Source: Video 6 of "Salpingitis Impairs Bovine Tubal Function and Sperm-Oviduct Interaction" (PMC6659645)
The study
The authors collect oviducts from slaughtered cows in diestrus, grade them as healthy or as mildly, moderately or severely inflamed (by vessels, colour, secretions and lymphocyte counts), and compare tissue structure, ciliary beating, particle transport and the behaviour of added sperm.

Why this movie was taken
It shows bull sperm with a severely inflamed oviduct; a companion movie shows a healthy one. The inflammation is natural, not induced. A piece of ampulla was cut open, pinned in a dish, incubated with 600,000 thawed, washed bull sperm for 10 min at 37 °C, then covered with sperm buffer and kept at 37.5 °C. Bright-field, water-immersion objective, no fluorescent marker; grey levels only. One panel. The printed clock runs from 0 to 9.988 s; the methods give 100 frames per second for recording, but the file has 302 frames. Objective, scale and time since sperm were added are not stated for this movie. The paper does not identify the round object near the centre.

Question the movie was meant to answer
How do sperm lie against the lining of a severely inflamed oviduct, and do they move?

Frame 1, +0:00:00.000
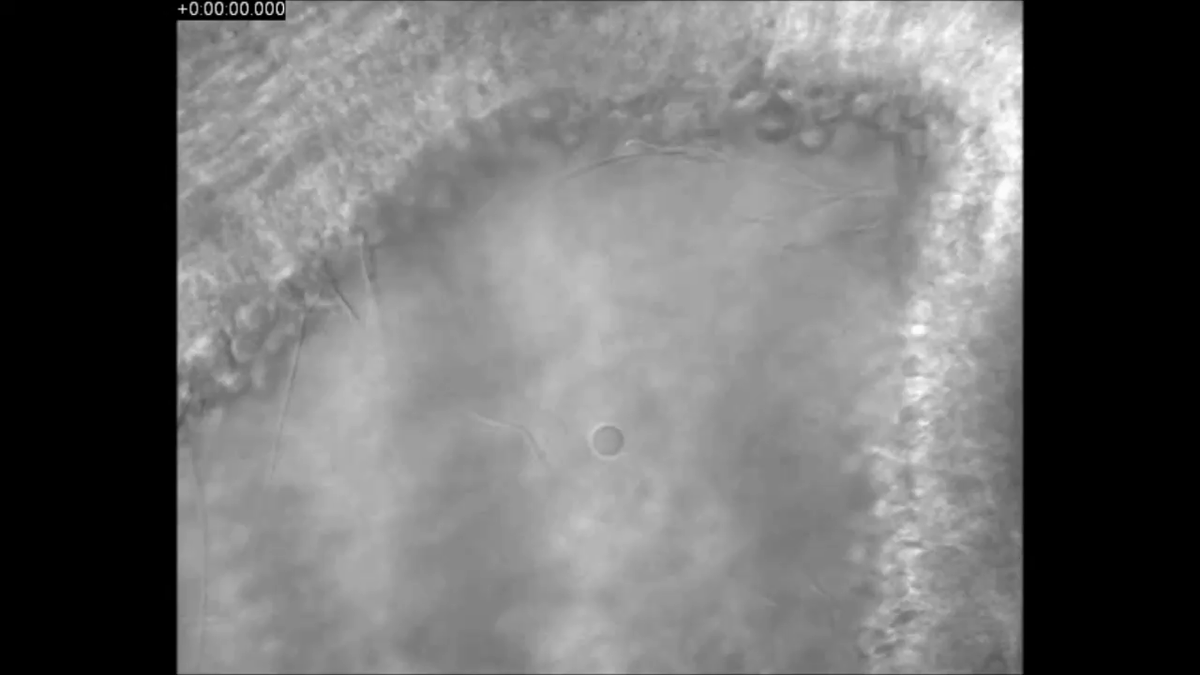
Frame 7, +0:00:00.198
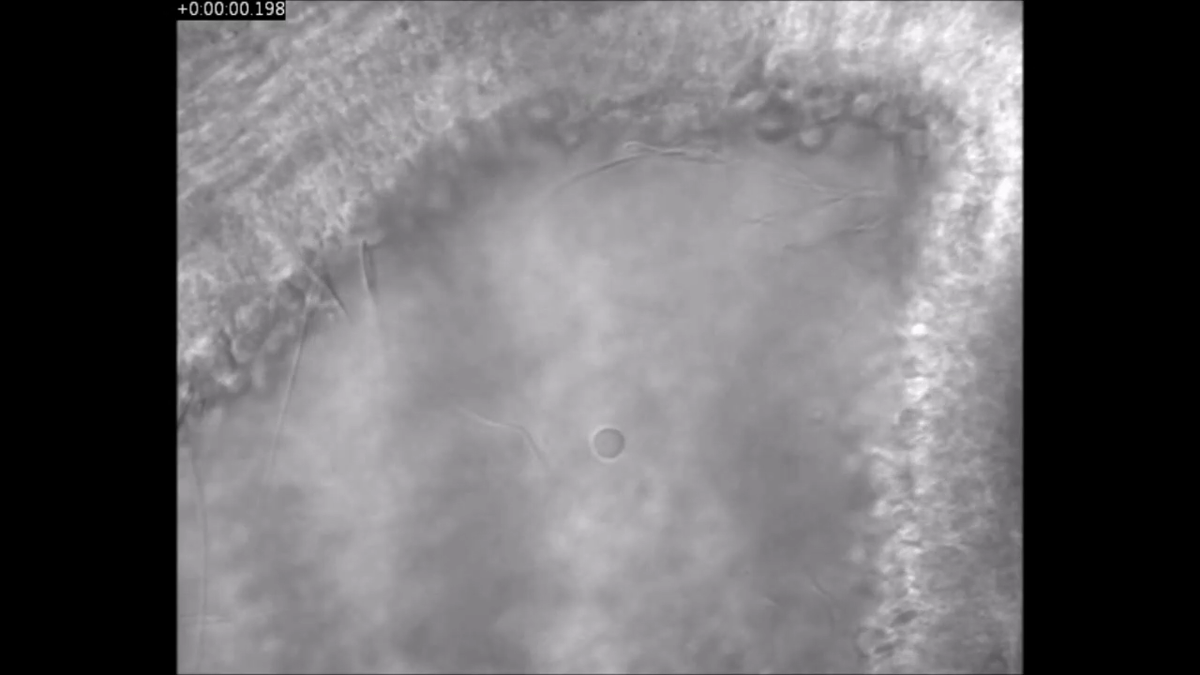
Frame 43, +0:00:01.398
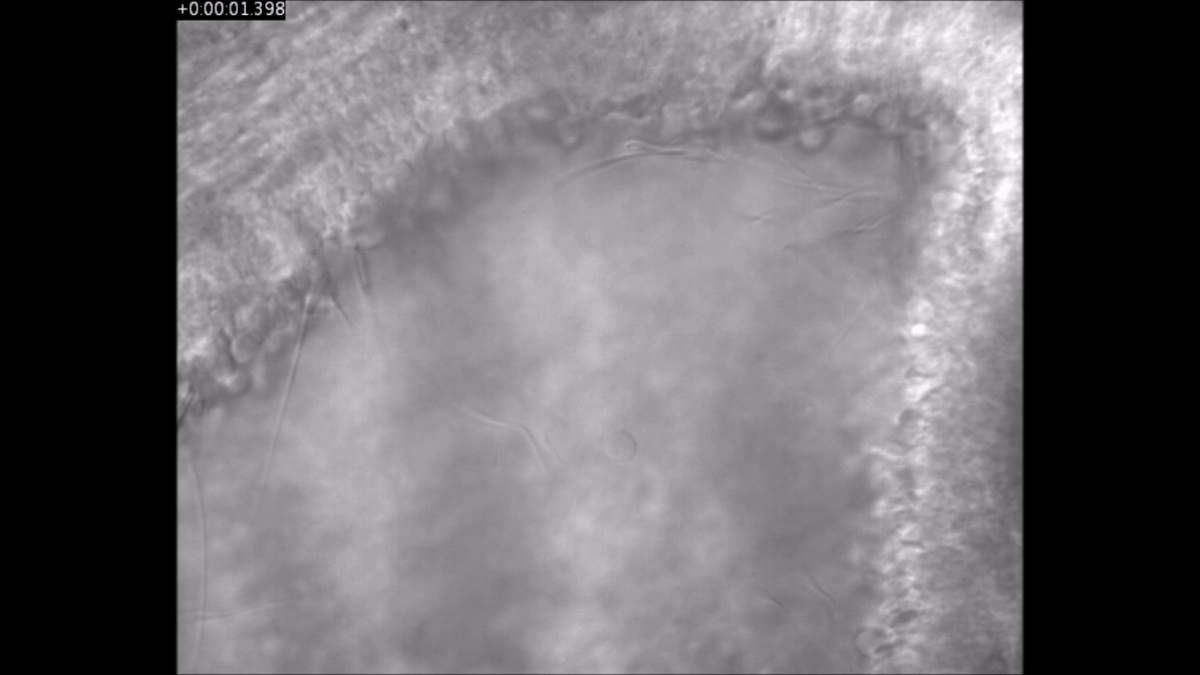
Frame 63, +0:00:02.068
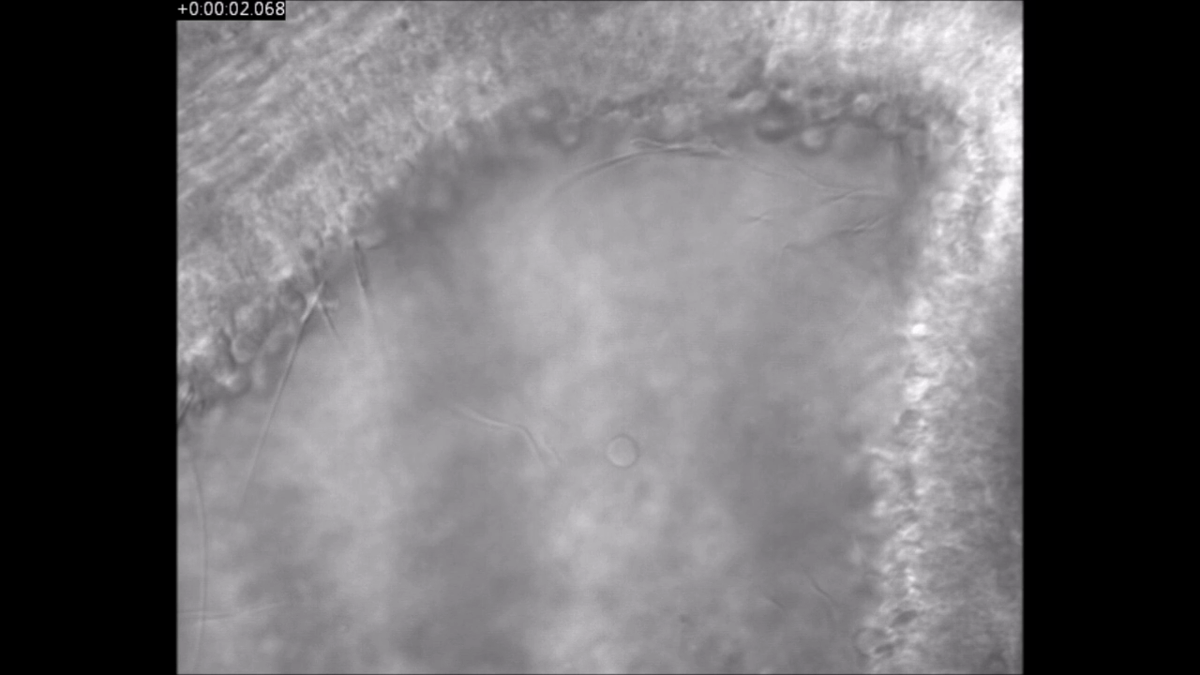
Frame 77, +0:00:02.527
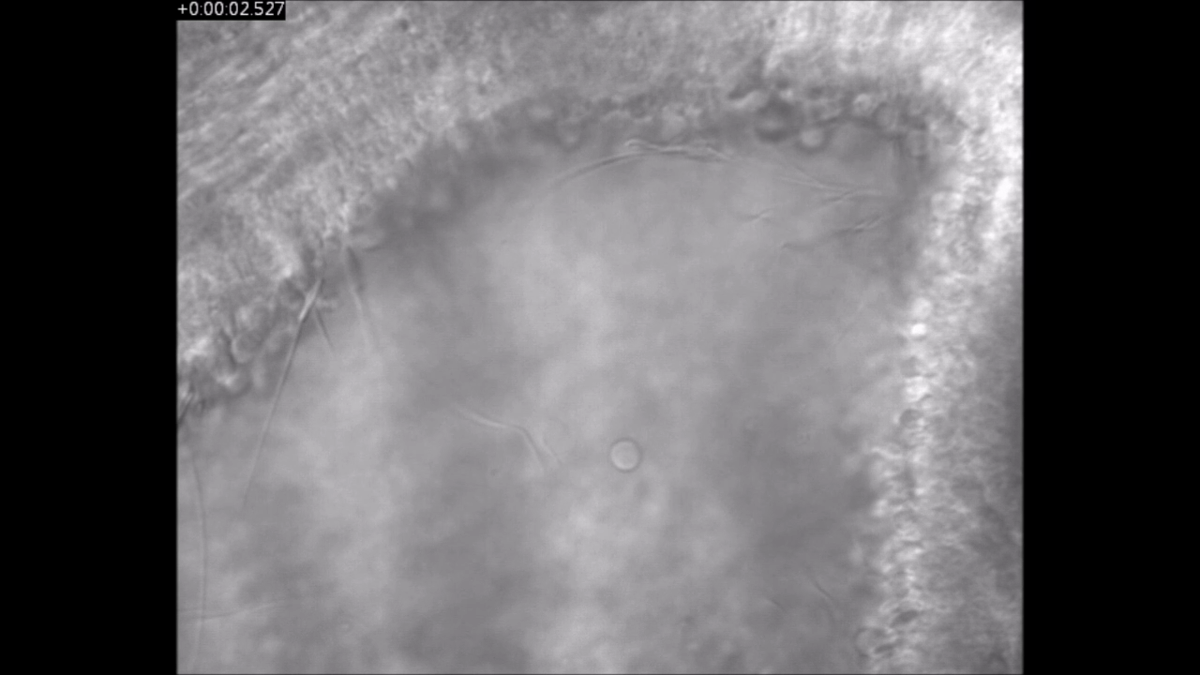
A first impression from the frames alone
An immotile-looking sperm acts as a steady mechanical reporter of the epithelium beneath it, at about 4.9 cycles a second for 10 s. My notes read the flat head turning face-on about every 0.2 s from start to finish, while the tail stays a nearly straight rod and slower swings of seconds are added on top. A constant rhythm entering from the head end, close to the patch rates on the opposite fold (about 4 to 6 per second), suggests that one or a few ciliated cells are driving it (inference). If so, the sperm amplifies ciliary motion that the optics do not resolve, and it shows that a living ciliary beat can move a sperm without transporting it. A feeble axial roll generated by the sperm's own midpiece is the main rival. Bull sperm heads are known to flash as the cells roll, so head flashing alone does not decide between them.

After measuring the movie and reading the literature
A stiff sperm rocks five times a second
One bull sperm in a severely inflamed cow oviduct, in a movie captioned as showing mostly immotile sperm, rocks about 4.9 times a second with an almost rigid tail, but the movie cannot show whether cilia push it or it turns itself, because a self-propelled sperm in the healthy oviduct flashes its head at nearly the same rate.

What drives this sperm is untested: that needs stopped cilia or killed sperm, and neither is in the files. What is seen is one sperm in one movie.

The caption says most sperm here are immotile and flat. The long, stiff sperm on the first fold does not swim, but its flat head turns once every fifth of a second for ten seconds, and its tail swings with it. Tracking gives 4.85 cycles a second, drifting between about 4.6 and 5.1. The file drops and repeats frames, so a faster beat might masquerade as this one; the printed clock's uneven steps make 4.85 fit better than 25 or 35, as artificial signals confirm. The field does not shake at this rate.

The tail is nearly a rod: a straight line accounts for 99% of the shape of its main motion, and bending at this rate is about a fifth of a pixel. The head follows the tail's line only in part, so a twitch at the neck is not excluded. The first reader saw correctly.

Does the epithelium drive it? In favour: no wave; the cell touching the head moves in step (0.82); a neighbouring sperm shakes at 4.9 per second with motion dying away from its head. Against: only 1 of 7 patches measured on this fold passes its null, and it sits where the sperm's own blurred image could fall. A self-propelled healthy sperm gives a coherent margin at its contact too (7 of 20 pixels). A patch across the field, which cannot be the contact, scores 0.72, unexplained. And in the healthy movie 1 of 2 sperm measured, visibly beating, flashes its head at 4.80 per second. The rate alone therefore does not point to cilia. That sperm is an imperfect match: its head and tail are only weakly linked at this rate (0.36).

The paper's mean ciliary rate in severe inflammation is about 15 per second, and my analysis recovers patches of 11-17 in its severe tissue movie. Here 7 of 9 patches tested favour rates of about 3-5 and two are ambiguous, so slow cilia are possible but not established.

The source text and Fig. 7 do not describe the rocking in what I read. The nearest paper, PMC7536416, names 'lagging' sperm with slightly moving head and slow, reduced tail movement; what is left as new is the rate and the straight tail of one such cell. I give feeble self-movement 50%, ciliary drive 40%, other passive shaking 10%.

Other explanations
1. Ciliary drive at the head contact (first reader): about 40%. For: straight, wave-free tail; the cell beside the head (280-302, 285-315) is coherent at 0.82 (null 0.61), slip 0.2 cycle; epithelium at 4.9 Hz about 115 px away (coherence 0.60, but null 0.81), so this rate occurs in tissue; sperm B moves at 4.9 Hz in phase along its tail with amplitude falling from 0.79 to 0.29 px away from the head, as for a tail shaken at its base; the coherence map of the top sperm also covers tissue above it, though its own image was not excluded, so that is untested. Against: in the healthy movie tissue within 15 px of a self-propelled sperm is coherent too (7 of 20 pixels above null, none beyond), so coherence at the contact does not prove drive; a patch about 650 px away scores 0.72 (null 0.43), unexplained and chosen because it had 4.85 Hz power; B does not follow its nearby 3.6 Hz patch (0.21, null 0.56).
2. Passive shaking by a neighbouring sperm, fluid or cell edge: about 10%. C crosses A but runs at 5.1-5.45 Hz (coherence 0.27); B is weakly coherent with A (0.56, null 0.52).
3. Aliasing, repeated frames or stage vibration as the source of A's rhythm: excluded.

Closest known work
PMC7536416 (opened as passages), nearest: bovine ampulla, same group. Same: bound 'lagging' sperm with slightly moving head and reduced, low-frequency tail movement; immotile sperm lying flat; 360-degree rotation of head and tail in sex-sorted sperm. Differs, and what is left as new: a measured rate with aliases excluded, a rod-like tail, and a comparison with nearby epithelium, in 1 sperm in inflamed tissue.
PMC4832340 (opened as passages): bovine ampulla with LPS; bound sperm scored motile or immotile, CBF 17-23 Hz; no link of sperm motion to local cilia in those passages.
PMC10293210 (opened as passages): sperm on beating oviduct spheroids; no such motion in those passages.
PMC4354980 (not opened, abstract only): mouse sperm roll at intervals tied to flagellar beat.
Seven other-paper searches showed no bound immotile sperm rocked by cilia; they cover titles and abstracts of open papers only.

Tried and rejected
A's rhythm as an alias of 25 or 35 Hz: rejected. Stage vibration: rejected. Travelling wave: tail phase shifts by about 115 deg along its length, but a straight rod whose shift and tilt are a quarter cycle apart gives the same (R2 0.99). Coherence as proof of ciliary drive: rejected. B following the 3.6 Hz patch: rejected. Shared slow phase trends between patches: too few degrees of freedom, not used. Limits: the field map of a check searched only up to 14.9 Hz, so it does not exclude faster cilia; of 9 epithelial patches tested to 50 Hz in a check, 7 favour the low rate and 2 are ambiguous (above A's head, 5.6 or 24.4 Hz; and 180-250, 230-280). Clocks of the other movies were taken as a 30 fps grid rounded to 10 ms after reading samples, not frame by frame.

